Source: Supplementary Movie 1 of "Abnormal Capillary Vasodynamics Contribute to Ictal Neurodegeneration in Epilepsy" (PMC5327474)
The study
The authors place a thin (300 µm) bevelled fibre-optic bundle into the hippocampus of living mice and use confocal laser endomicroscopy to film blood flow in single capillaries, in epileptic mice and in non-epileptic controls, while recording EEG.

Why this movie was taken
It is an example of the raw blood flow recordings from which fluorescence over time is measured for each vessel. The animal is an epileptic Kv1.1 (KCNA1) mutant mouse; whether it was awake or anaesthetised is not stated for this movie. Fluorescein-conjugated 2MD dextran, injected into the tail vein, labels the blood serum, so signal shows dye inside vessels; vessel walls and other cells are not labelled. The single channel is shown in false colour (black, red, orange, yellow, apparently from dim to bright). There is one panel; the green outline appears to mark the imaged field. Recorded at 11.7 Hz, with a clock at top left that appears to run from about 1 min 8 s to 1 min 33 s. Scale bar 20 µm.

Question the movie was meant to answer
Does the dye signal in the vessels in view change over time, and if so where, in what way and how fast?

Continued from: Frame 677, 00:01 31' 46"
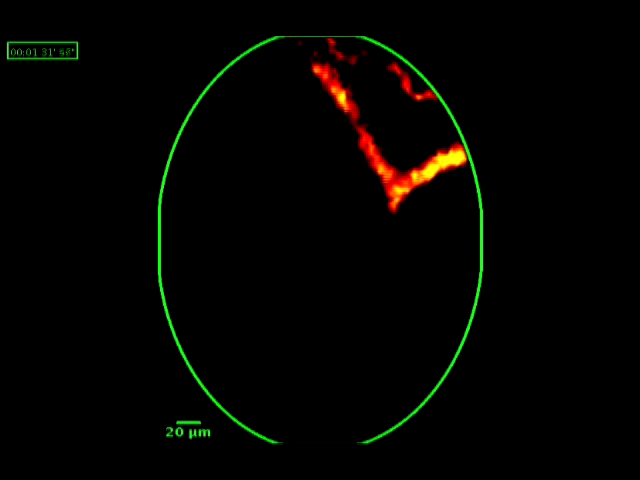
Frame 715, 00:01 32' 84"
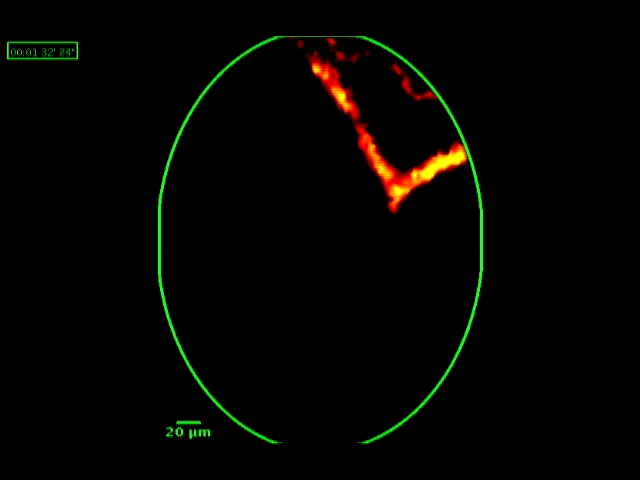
The curved capillary keeps losing plasma signal: over 1.4 s its outer half dims and thins further, by about two fifths, and the brighter spot at its outer bend fades. Inner-half remnants and the gap change less. This vessel filled within about a second, stayed full for about three and has declined for roughly twelve without going fully dark. One reading is a sudden clearance of cells followed by gradual return of red cells, perhaps with slowing flow. Another is a constricted lumen forced open quickly by blood pressure and then slowly narrowed again by its mural cells, which fits the pace of both phases. Local drift through focus could produce the same sequence.

The half of the long limb nearest the bend brightens within about 0.3 s and then fluctuates, so its dimming was flicker or a very brief dip. The short limb stays near saturation and the thin stretch persists, so the sustained loss remains local. Dye intensity alone cannot show whether this capillary's flow has stopped, or whether a seizure was involved.

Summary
Hippocampal capillaries supply neurons through lumens about as wide as a red cell. The dextran marks plasma, so signal falls when red or white cells displace plasma, the lumen narrows or the vessel leaves focus.

Two connected limbs stayed largely plasma-filled from 8.5 to 32.8 s (after 1 min). Brief dips near 11.5, 13.2, 17.5, 22.5 and 25.9 s reversed within about 0.2 s, consistent with passing blood cells or small tissue movements.

A neighbouring curved capillary behaved differently. It showed no detectable dye until about 16 s, filled from its end at the field edge within about a second, and stayed bright for about three. From about 20.5 s its inner half faded, a gap opened at the join near mid-length by about 25.9 s, and the outer half followed; only faint remnants remained at 32.8 s. While it was full, the long limb was about 7–9% dimmer. The authors caption this as release from vasospasm followed by slow reconstriction over about 10 s. The time course fits that reading, but sudden clearance and gradual return of cells, or local focal drift, could look the same.

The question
Yes, dye signal changes over time, and the movie shows clearly where and how fast, although only above the display threshold. The curved capillary is dark at 8.48 s, partly visible at 16.37 s, and filled throughout at 17.24 s. Its inner half is dimmer by 22.43 s, a gap is present at 26.01 s, and little signal remains at 32.84 s: a rise of about one second and a decline of about twelve. The main limbs change briefly and recover, as between 25.92 and 26.01 s. The cause is answered only partly: walls, blood cells, depth and EEG are not shown, so this movie alone cannot establish constriction, stopped flow or a link to seizures.

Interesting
1. The curved capillary fills much faster than it empties while its neighbours stay filled. Pressure forcing open a constricted lumen that then slowly narrows, or a cellular plug clearing, would both do this. I am sure of the asymmetry, but not the cause. It is not unique to epilepsy: in the same study's wild-type movie, one branch also loses dye slowly and regains it abruptly. Labelled walls and blood cells, filmed with rapid depth stacks, would separate the causes.

2. The join that opens as a gap was also dark while the vessel filled, as was a dark spot beside it. Both are therefore probably fixed features, such as a narrower or deeper lumen or uneven fibre sampling, rather than a newly lodged cell; my confidence is moderate. A mural cell sitting there is possible. Labelled pericytes would show whether the lumen narrows at that place.

3. The long limb's thin stretch persists throughout, bridged by dye only momentarily, as near 22.6 and 30.7 s. It may be a fixed narrowing or a dip below focus; my confidence in either is low. A depth stack would distinguish them, and line scans would show whether red cells slow there.

